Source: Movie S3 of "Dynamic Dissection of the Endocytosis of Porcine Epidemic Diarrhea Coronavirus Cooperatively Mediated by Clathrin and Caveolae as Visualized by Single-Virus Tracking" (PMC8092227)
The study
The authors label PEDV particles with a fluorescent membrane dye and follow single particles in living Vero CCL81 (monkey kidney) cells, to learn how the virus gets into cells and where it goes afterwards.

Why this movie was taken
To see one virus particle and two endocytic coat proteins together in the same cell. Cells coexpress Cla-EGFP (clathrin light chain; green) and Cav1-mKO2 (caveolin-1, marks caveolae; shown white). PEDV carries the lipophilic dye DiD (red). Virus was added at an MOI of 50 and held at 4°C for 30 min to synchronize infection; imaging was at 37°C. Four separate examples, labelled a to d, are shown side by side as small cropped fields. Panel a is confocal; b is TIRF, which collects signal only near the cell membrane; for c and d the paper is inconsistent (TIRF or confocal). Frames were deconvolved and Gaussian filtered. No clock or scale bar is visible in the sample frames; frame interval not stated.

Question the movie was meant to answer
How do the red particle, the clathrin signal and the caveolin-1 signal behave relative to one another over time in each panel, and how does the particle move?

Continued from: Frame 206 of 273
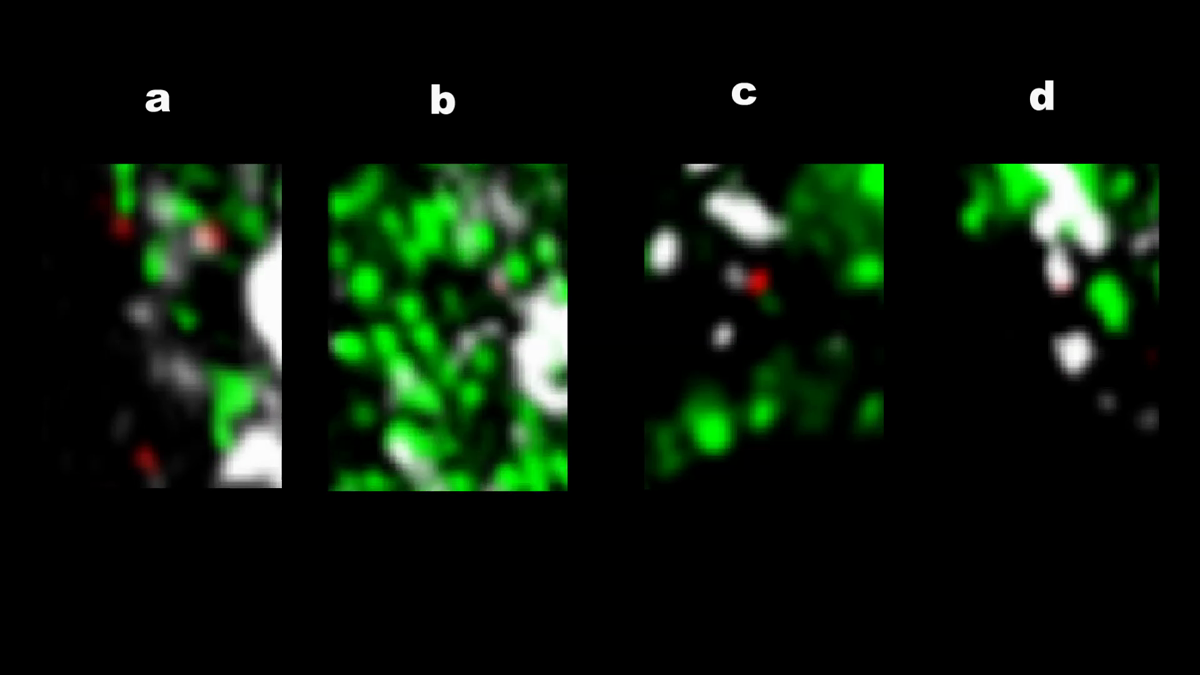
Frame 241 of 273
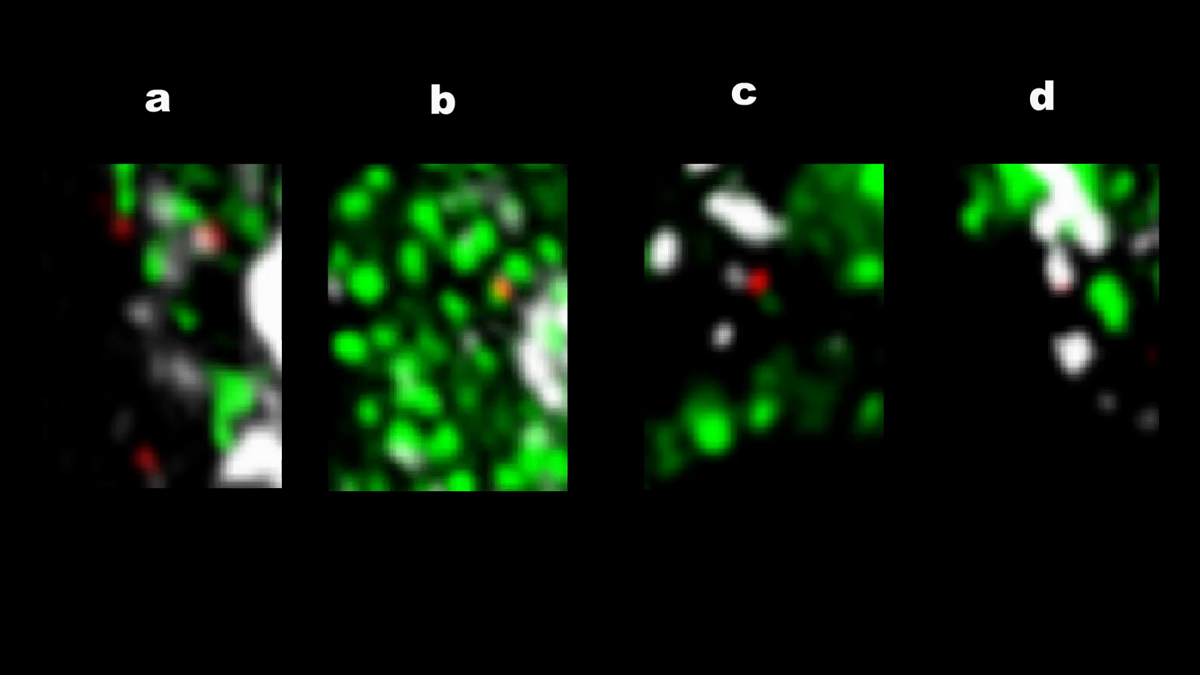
In b, clathrin gathers at the anchored virus while caveolin-1 drops away. DiD returns at the same site early on, which rules out bleaching as the cause of its earlier fade and makes a brief shift in depth within the TIRF layer the likeliest explanation. The recovered virus first has a mainly caveolin-1-like overlap. Clathrin then appears along one edge, persists there, and by the end overlaps the virus with little caveolin-1 left. The neighbouring clathrin spot stays separate throughout, so it is unlikely to account for this gain. A pit assembling at the virus is therefore plausible. However, clathrin has built up and been lost at this virus before without departure, and there is no clathrin loss yet to indicate uncoating.

Panels a, c and d are static throughout, background included. Their clips have ended, so whether docking at the new caveolin-1 structure in d lasts cannot be judged.

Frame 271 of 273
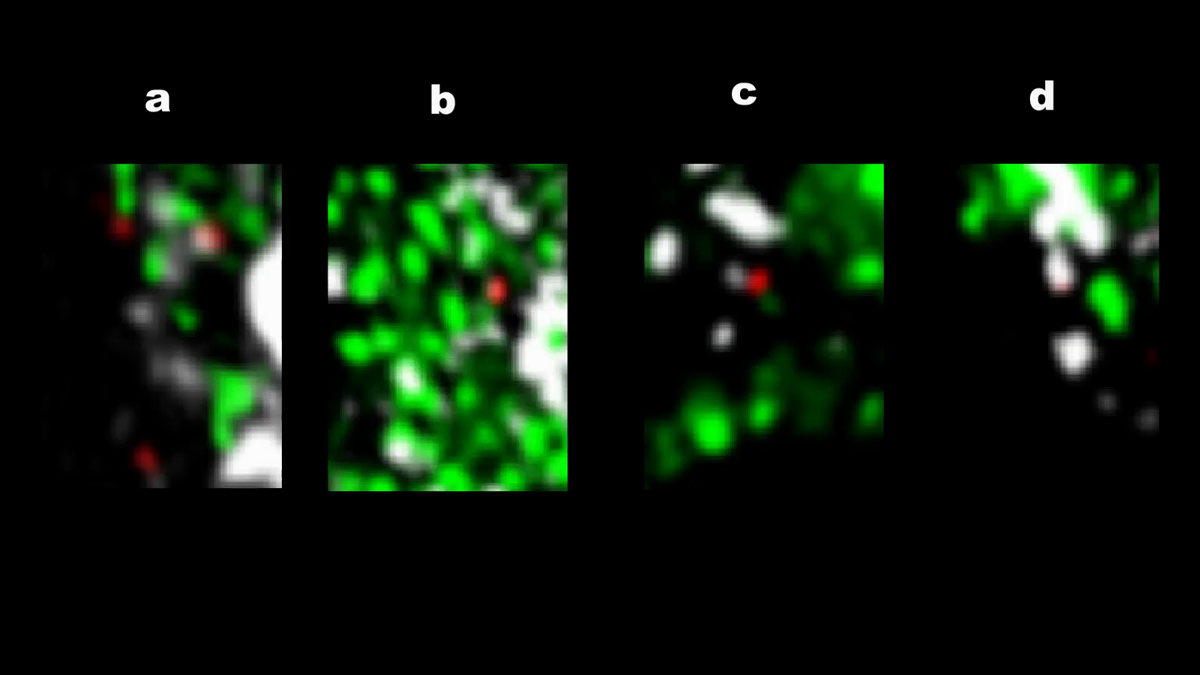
In b, the virus loses clathrin first and caveolin-1 afterwards, ending nearly bare. The clathrin at its lower edge persists briefly, then goes as a pale, caveolin-1-rich overlap takes over. The adjacent clathrin spot is still present at that point and fades only later, so the loss on the virus is not just that neighbour disappearing. Caveolin-1 overlap then weakens, and by the end DiD dominates, although other caveolin-1 structures are bright, so general dimming cannot explain it.

The clathrin pit I proposed last time has therefore not led to visible entry. Uncoating would also remove clathrin, but the virus shifts only slightly and stays in the TIRF layer, so internalization is not shown and an abandoned pit fits as well. Caveolin-1 has dipped this low on the virus before and come back, so its loss at the very end may not be final. The virus probably sits at a site where caveolin-1 is usually present and clathrin comes and goes, without committing visibly to either.

Panels a, c and d remain frozen and add nothing new.

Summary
PEDV needs host membrane machinery to enter a Vero cell. Clathrin typically assembles into a transient pit and is stripped off after scission, whereas caveolin-1 usually stays with its carrier. The four particles behave differently. Times are frame numbers; each acquired image is held for five frames and the real interval is unknown.

In a, the virus starts with both coats (frame 1). Clathrin comes and goes while caveolin-1 is steadier. The virus contacts a caveolin-1-rich body (91–116), separates (121), then moves with caveolin-1 in two long steps (151–161).

In b, the virus creeps only about two spot widths. Caveolin-1 is present in most images; clathrin comes in episodes, the clearest at 16–66 and 216–251, each lost without departure. Both are low at 271.

In c, the virus wanders locally, gains clathrin (about 121–166), loses most of it by 171, then jumps about six spot widths by 176, where the clip ends. Clathrin is bright again at the vacated site.

In d, caveolin-1 joins a bare virus by 11. The pair docks on a larger caveolin-1 structure by 41, leaves and returns (116–121), moves with it (161), separates again (171), and enters another cluster by 181 before drawing partly back.

Clips a, c and d stop at 171, 176 and 196.

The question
The movie answers this partly. In a, the virus keeps caveolin-1 through local jitter and one run, while clathrin associates intermittently and is left behind (76–171). In b, it barely moves, with caveolin-1 steadier than clathrin (1–271). In c, it is mostly bare and nearly still, gains and loses clathrin, then jumps away; caveolin-1 contact comes only at the end (176). In d, it mostly travels with caveolin-1, apart from one nearly bare moment (111), shuttling around a larger structure before leaving, with no lasting clathrin (11–196).

Relative behaviour and motion are clearest in d and the run in a. Scission and internalization are never shown, and b remains ambiguous.

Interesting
1. In a and d the virus contacts larger caveolin-1 bodies and comes away with caveolin-1. This could be reversible docking without full mixing; in d, virus and body shifting together argues for a physical tie. I am moderately sure of contact and separation, less of docking over stacking, especially in a. Overexpressed caveolin-1 can accumulate in late endosomal structures (PMC4921483), so test endogenously tagged caveolin-1 with Rab5 and Rab7 markers, and use correlative electron microscopy.

2. Clathrin and caveolin-1 repeatedly overlap one particle in a and b. They could meet at a shared site, or be neighbours blurred together. In b, caveolin-1 on the virus exceeds that at most random positions in the field, but clathrin is so crowded that its overlap is no greater than chance would often give. Confidence in a shared site is low. Simultaneous multicolour super-resolution imaging would test it.

3. In c, departure follows clathrin loss after a long, mostly bare wait. Capture might depend on slow receptor engagement or a pit that happens to form there. I am fairly sure of the order, but unsure that it is entry: the move is one unseen jump, and clathrin reappears where the virus had been. That could be a structure left behind or a new pit at a hotspot. Faster imaging, dynamin inhibition and a pH-sensitive surface label could test scission and internalization, and nocodazole could test whether the later movement needs microtubules.

